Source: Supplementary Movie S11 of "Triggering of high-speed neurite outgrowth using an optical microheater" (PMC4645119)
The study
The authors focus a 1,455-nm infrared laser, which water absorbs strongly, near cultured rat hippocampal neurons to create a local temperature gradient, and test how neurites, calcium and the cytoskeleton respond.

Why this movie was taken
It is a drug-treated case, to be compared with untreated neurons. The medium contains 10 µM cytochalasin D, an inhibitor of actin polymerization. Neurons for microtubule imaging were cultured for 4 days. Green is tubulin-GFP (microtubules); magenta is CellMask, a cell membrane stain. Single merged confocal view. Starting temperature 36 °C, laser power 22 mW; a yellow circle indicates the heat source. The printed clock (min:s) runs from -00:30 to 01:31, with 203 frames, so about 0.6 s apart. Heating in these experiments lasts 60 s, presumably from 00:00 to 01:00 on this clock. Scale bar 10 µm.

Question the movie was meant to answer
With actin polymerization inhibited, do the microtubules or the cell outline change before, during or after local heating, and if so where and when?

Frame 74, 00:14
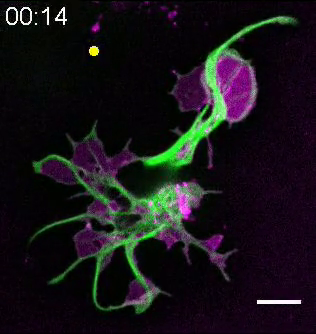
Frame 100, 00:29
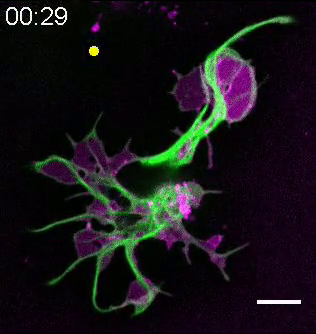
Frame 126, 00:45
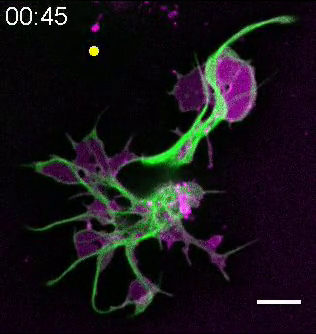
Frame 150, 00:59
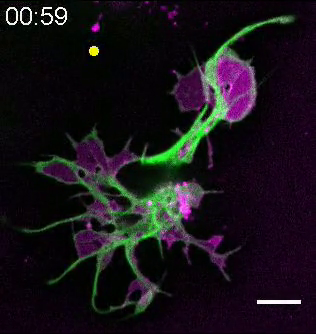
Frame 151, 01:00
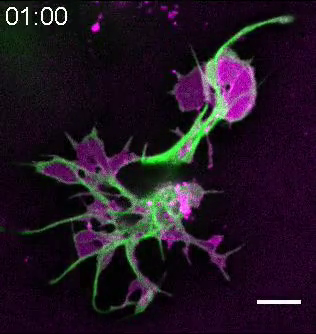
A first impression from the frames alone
Openings appear in several thin sheets, and small ones narrow while large ones persist. Seen: dark gaps in both channels open or widen during heating in separate sheets of both cells. After heating, the largest in the heat-facing lamella and the one by the hooked neurite remain, while a smaller one and the one in the rounded expansion narrow. Known from other cells: when actomyosin is weakened, thin cell sheets can open through-holes in a dewetting-like way, with tension competing against the cost of the rim. Inference: the same physics may apply in actin-poor neuronal sheets, with heat lowering the barrier and a critical size dividing closing from stable holes. Bundle tension tearing the sheet, or vacuoles, are alternatives.

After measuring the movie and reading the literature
Gaps open in thin neuron sheets during warming
In three movies of rat neurons warmed by a nearby laser for a minute (no drug, an actin drug, or microtubule drugs; one field each), new gaps appeared in thin sheets of the cell, most of all with the microtubule drugs, but no unheated movie exists to show that warming caused them.

No unheated movie, outside dye, z-stack or force measurement exists here, so what follows shows timing, not cause.

Gaps do open in thin sheets between neurites of this cytochalasin D movie, but three of the four named are new, not all. Two small round ones appear during heating: B, beside the heat-facing lamella gap (0 to about 22 px, 1.1 µm²), and C, in the rounded expansion (centre brightness 0.88 of the sheet falling to 0.28). D, a large crescent by the hooked neurite, starts at about 46 s and reaches 8.4 µm². The prominent gap A in the heat-facing lamella pre-exists and widens from 9-17 to 48 px. Only A and D lose membrane dye to the level of nearby medium; B and C do not, so they may be thinning, vacuoles or unresolved holes. Drift and repeated frames are excluded, and dimming of the dye was normalised out. Three intact control spots were flat and one rose transiently; three near edges or bundles were set aside, and two of those rose.

After cooling A, B and C narrow and only D stays. Four gaps cannot establish a critical radius.

The other movies change the explanation. Openings appear in both comparable ones, neither with cytochalasin. In the colchicine plus taxol growth cone, enclosed gaps rise from 0-0.2 to 12-17 late in heating, at three thresholds, and the sheet becomes a lasting net of arcs and spokes. In the untreated growth cone they rise from 0-0.3 to 2.7-4.0 after heating, but 1.7 were present in the first seconds, and its whole-cell count shows no clear effect. Some may be enclosed by touching filopodia. Each condition is one field. So cytochalasin is not required; whether it changes the effect is untested. The authors found it fragments F-actin without reducing its amount.

My best reading, about 50%, is that warming-related tension or rearrangement makes thin sheet give way between stiffer ribs. Bundle movement probably helps at A and D. That D opens last, though farthest from the source, speaks against a simple local-temperature trigger.

The source shows these cells in Supplementary Fig. S12 and plots area decrease in Fig. 5b, but I found no mention of holes. Tension-linked openings are known in formin-deficient fibroblasts, the nearest paper opened, and in endothelium; sheet loss between filopodia is known in growth cone collapse. What is left as new is the neuronal, heated setting. The decisive test is an unheated series with outside dye and myosin inhibition, starting with colchicine plus taxol, where the effect is largest.

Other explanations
1. Bundle movement and tearing geometry (about 25% as main cause). For: A lies between two bundles and pre-exists; D is a crescent along a thick band that leaves a thin strand. Against: B and C are round and within sheet; S12 does it with microtubule dynamics blocked. 
2. Vacuole or local thinning rather than a through-hole (about 15% overall; more likely for C and possible for B). For: C shows a green ring while membrane dye is still about 0.8 of sheet, B and C never reach medium level, both fade on cooling. Against: A and D reach medium level. 
3. Cytochalasin-dependent dewetting as proposed (under 10% as a requirement). Against: S10 and S12 lack the drug and show gaps, and the authors report cytochalasin fragmented F-actin without reducing its amount. That cytochalasin modifies the effect is untested. 
4. Ordinary sheet turnover, or light/heat damage. Cannot be excluded without an unheated movie; S10's early gaps favour turnover there. 
5. In S10 and S12 filopodia touching each other may enclose some counted gaps; the share is unmeasured. 
6. Focus, quenching or compression (under 5%): local ratio, both channels and persistence after cooling argue against. Causes can combine, so shares overlap.

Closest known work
Nearest: PMC11524191 (opened at passages): fibroblasts lacking mDia1/3 form transcellular macroapertures under tension and contractility, and stretch induces them. Same kind of opening in thin adherent sheet; differs in cell type, genetic cause, no heat. 
PMC5490010 (opened at passages): endothelial tunnels as cellular dewetting, membrane tension against rim line tension. Differs: toxin trigger, relaxed actomyosin. 
PMC10959525 (opened at passages): thinning, membrane tension and bending rigidity set nucleation. Differs likewise. 
PMC3705140 (opened at passages): growth cone collapse begins with lamellipodium loss while filopodial bundles persist; close to S12's outcome; no heating, and no holes in the passages read. 
PMC8185649 (not opened; listing only): WAVE complex and sealing of endothelial holes. 
Left as new: only that such gaps appear in neuronal sheets during a minute of local heating. My ten allowed searches cover titles and abstracts of open papers (nine made), so absence from print is weakly tested.

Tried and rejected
Whole-cell gap count in S11 (uninformative) and in S10 (5.1 before, 4.3-6.0 during, 6.3-6.7 after: no clear effect). Critical radius. Cytochalasin as a requirement. Three control spots set aside after the fact, two of which rose. S1, S3, S13 as controls: not testable. Drift, repeated frames, quenching: do not explain it.

